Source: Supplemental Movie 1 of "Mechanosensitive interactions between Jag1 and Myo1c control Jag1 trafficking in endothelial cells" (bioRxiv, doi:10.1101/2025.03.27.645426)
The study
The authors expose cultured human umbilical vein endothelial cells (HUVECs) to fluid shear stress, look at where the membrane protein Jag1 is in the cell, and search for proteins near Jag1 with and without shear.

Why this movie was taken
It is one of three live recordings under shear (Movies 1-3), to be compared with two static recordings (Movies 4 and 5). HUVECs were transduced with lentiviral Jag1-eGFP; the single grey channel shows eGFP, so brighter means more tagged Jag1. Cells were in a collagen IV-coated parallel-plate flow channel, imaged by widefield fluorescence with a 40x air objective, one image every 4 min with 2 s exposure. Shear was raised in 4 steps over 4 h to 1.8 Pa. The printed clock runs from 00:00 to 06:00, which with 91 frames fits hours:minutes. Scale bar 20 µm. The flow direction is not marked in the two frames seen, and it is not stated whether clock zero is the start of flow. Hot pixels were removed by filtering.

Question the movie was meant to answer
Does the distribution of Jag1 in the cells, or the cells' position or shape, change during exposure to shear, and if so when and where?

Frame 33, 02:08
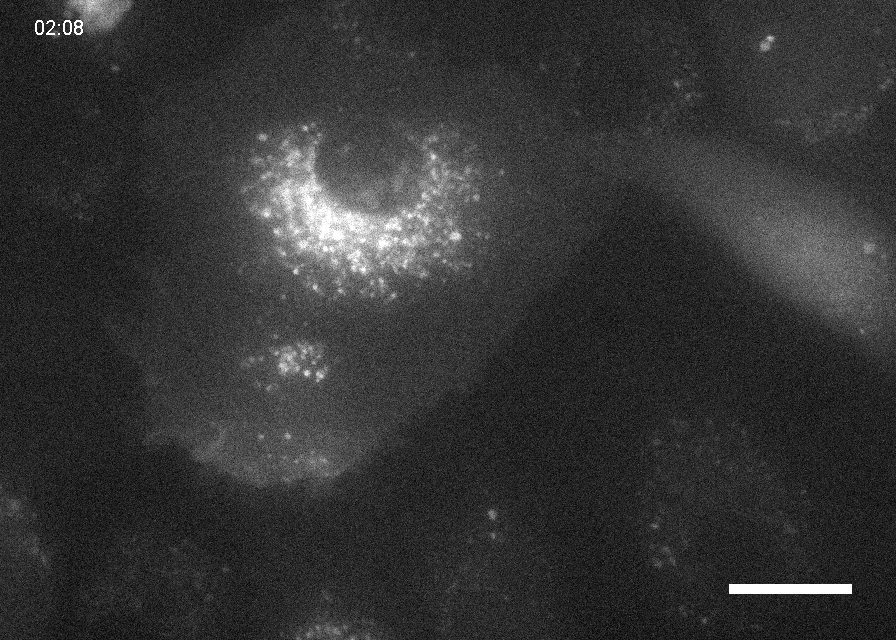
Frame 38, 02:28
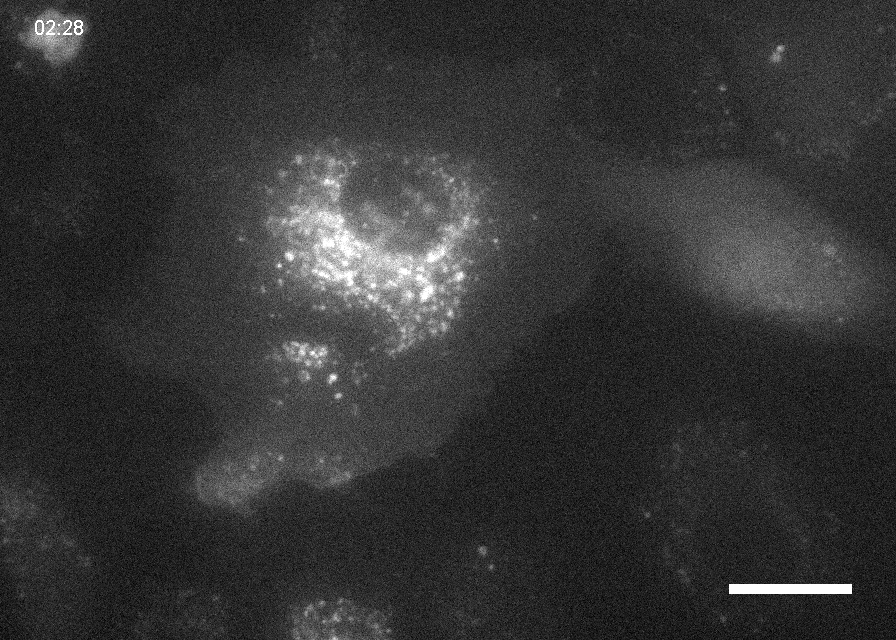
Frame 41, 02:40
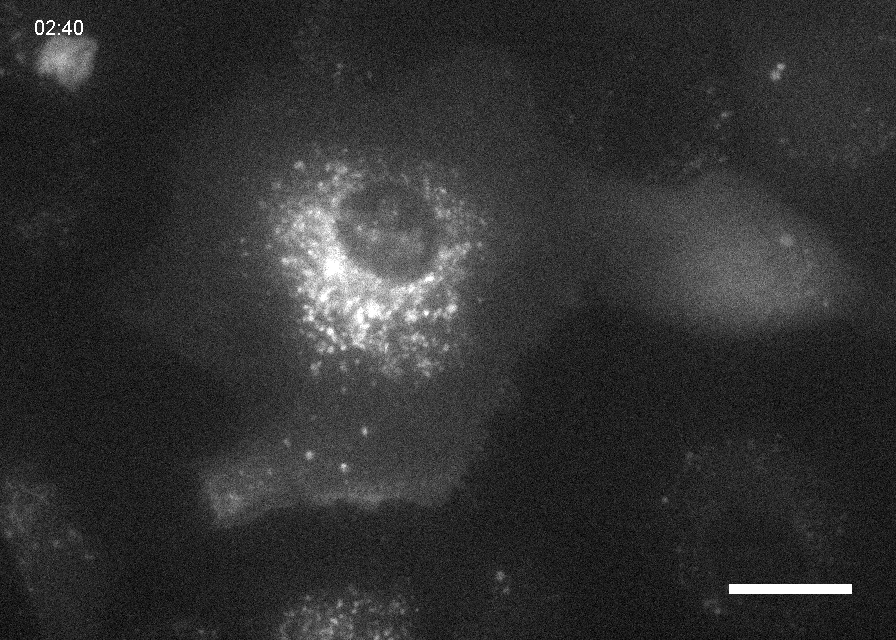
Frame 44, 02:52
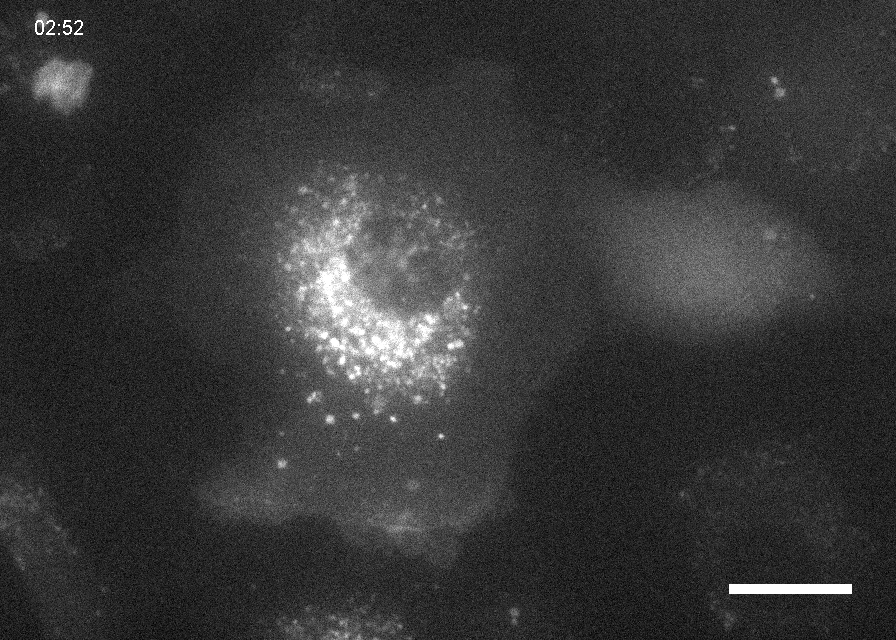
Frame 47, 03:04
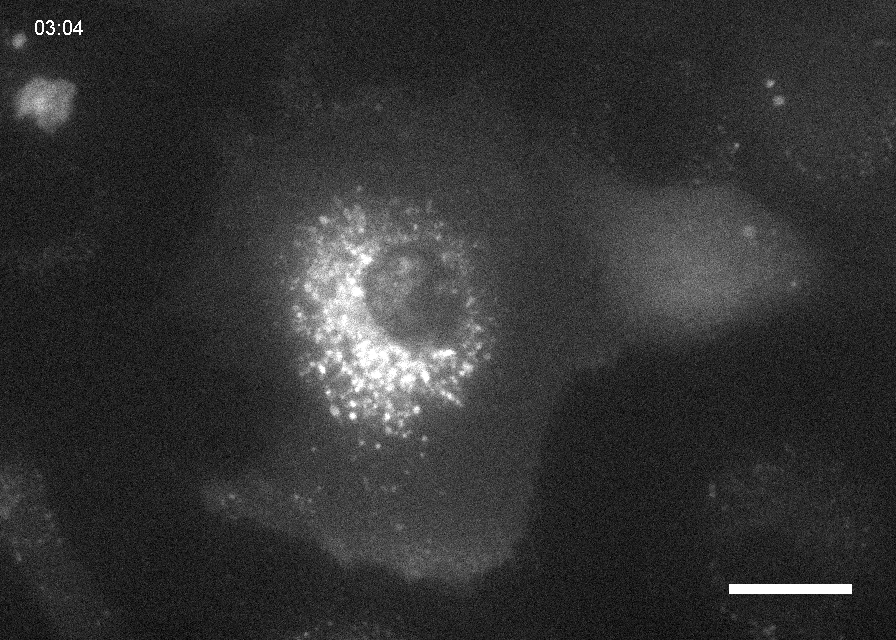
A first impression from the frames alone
Separate cells switch from upstream to sustained downstream movement near the same time (about 01:48-02:08). Seen: the central nucleus and several landmarks move upstream during the first 1-2 h. The central cell reverses from about 01:48. The vesicle pair in the downstream faint cell reverses at about 02:00-02:08. The upper right pair then moves steadily downstream until 06:00 and looks faster in the last 45 min. Inference: this could be a field-wide change in preferred direction as the stepwise shear crosses a threshold, with low shear permitting upstream movement. Unequal displacements, sideways motion of the tapered neighbour and one cell moving against the trend argue against drift alone, but drift could supply a common component. The step times and clock zero relative to flow are unknown.

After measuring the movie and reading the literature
Endothelial cells move upstream, then turn downstream
In two of three flow recordings, vessel-lining cells mostly crept against the flow for about 1 to 1.5 hours and then turned, at scattered times, to move with it; the third flow recording moved with the flow from the start and some unsheared cells also reversed, so flow is not shown to be the cause.

First, what could not be tested: there is no pump log, no stated clock zero, no fixed mark on the slide, and no statement that Movies 1 and 2 are independent. Cause is therefore untested.

The reader saw cells go upstream and then downstream, switching at about 1:48-2:08, and suggested a shear threshold. Flow runs down the image. In Movie 1 the field moves upstream at 5-22 um/h until about 1:40, then downstream at 20-30 um/h or more. The bright central cell turns at 1:36, the lower vesicle pair at 1:56; the upper-right pair is already going downstream by about 1:20-1:40, and the tapered neighbour mostly slides sideways. The switch is real but looser than described, and the last 20 min median is slightly upstream.

The sister movies decide how far this goes. Movie 2 repeats it: 8 of 9 tracked cells start upstream and all 8 turn, from 0:48 to 3:08. Movie 3 does not: 17 of 21 cells move downstream in the first hour and 1 of 18 goes from up to down; its field bias fades to about zero from 2:48 to 6:18 before returning. So 2 of 3 shear movies.

The static movies weaken a flow explanation. Neither shows the sequence as a field, but Movie 4 moves about 37 um in one direction by 4 h and its patches mostly point the other way between 5:00 and 8:00, with a pause (the a check sum is merely flat from 4:40 to 6:00). In Movie 5, 8 of 10 usable but weak tracks reverse, 2 of them up-then-down.

Drift may contribute to the tight early upstream phase. It cannot alone make the downstream phase, because some cells stand still or go up while others go down. My jitter test had no power.

I favour correlated sheet migration that gains a downstream bias in these shear recordings (about 45%, inference). A common threshold is unlikely, given turns scattered over more than 2 h within one movie and the absence in Movie 3.

The paper reports migration along shear and raises shear magnitude as a reason for its direction; Fig. 1D hints at the upstream phase without comment. Context-dependent movement with or against flow is known, and so is a threshold of opposite sign in HUVECs. Seven searches found no report of HUVECs turning during a ramp; they were not exhaustive.

Decisive test: beads fixed to the slide, pump log, and ramps with shifted steps beside constant low, constant high and no shear.

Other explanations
1) Shear-magnitude threshold: about 15%, untested. For: median zero at 1:20-1:40 in 2 of 3 shear movies, inside the 4 h ramp. Against: Movie 3 (1 of 18 cells), turns from 0:48 to 3:08 in Movie 2, reversals in static tracks. 
2) Stage or slide drift as main cause of the early upstream phase: about 20%; a contribution is likelier. For: tight early velocities (-25 to -19 um/h in Movie 1, -17 to -13 in Movie 2 at 0:20); no fiducial. Against: cells differ in the same hour (central -18, lower pair -8; Movie 2 -15 to -4, H +13), with weak tracks among them. Drift alone cannot make the downstream phase: the tapered neighbour is at -7 and 0 while the central cell is at +9 and +25; a neighbour's spot near (732,170) is still for about 1 h (frames 56-72) while the central cell moves down. Cell G in Movie 2 (-28, -7 while others are at 0 to +29) agrees but is weak (NCC 0.36). 
3) Chance collective fluctuation unrelated to flow: about 20%. Static Movies 4 and 5 make this credible for 2 of 3 movies, more so if Movies 1 and 2 share one experiment.

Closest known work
Nearest opened: PMC13731646 (in part): microvascular monolayers migrate collectively against impinging flow for 20 h; it states that macrovascular cells go with flow, and lymphatic cells against it when dense and with it when sparse. Same: collective movement along the flow axis with context-dependent sign. Differs: cell type, shear gradients, no reversal in the passages read. PMC4798962 (opened in part): HUVEC polarity at 2 Pa for 4 h, fixed, with a threshold above which cells go AGAINST flow; opposite sign to this movie. PMC4337723 (search result only): preferred shear range set by VEGFR3. PMC7005002 (search result only). Left as new: an upstream-to-downstream turn in the same HUVECs during a recording with a shear ramp, in 2 of 3 movies, cause unknown.

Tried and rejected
Not run: substrate-fiducial registration (none found), alignment to the pump log (not available), a formal test of synchrony (too few independent cells), tracking of all static cells by hand. Nearest-neighbour linking in the perinuclear cloud gave only a few um/h: rejected, since the nucleus moves about as far per frame as the link limit. First PIV noisy. A full-field script returned nothing. Shared-jitter test: Movie 1 v Movie 2 0.17, but halves of one movie only 0.12-0.20, so no power. Ring cell as fiducial: locked to the scale bar; masked re-run NCC down to 0.25, and it gave -9, +2, -7, +8, +2 um/h. Automatic static tracks: many low NCC, only the first 12 per movie printed; counted above as adverse but weak evidence. No repeated frames. Positive control: patches follow the obvious central-cell journey, and the upper-right pair's 49 um agrees with about 52 um in the field sum over the same frames. Corrections to my first submission: seven searches, not ten; static Movie 5 reversals, the Movie 3 pause and the late upstream median in Movie 1 were left out; the range for cells compared with G was too narrow.

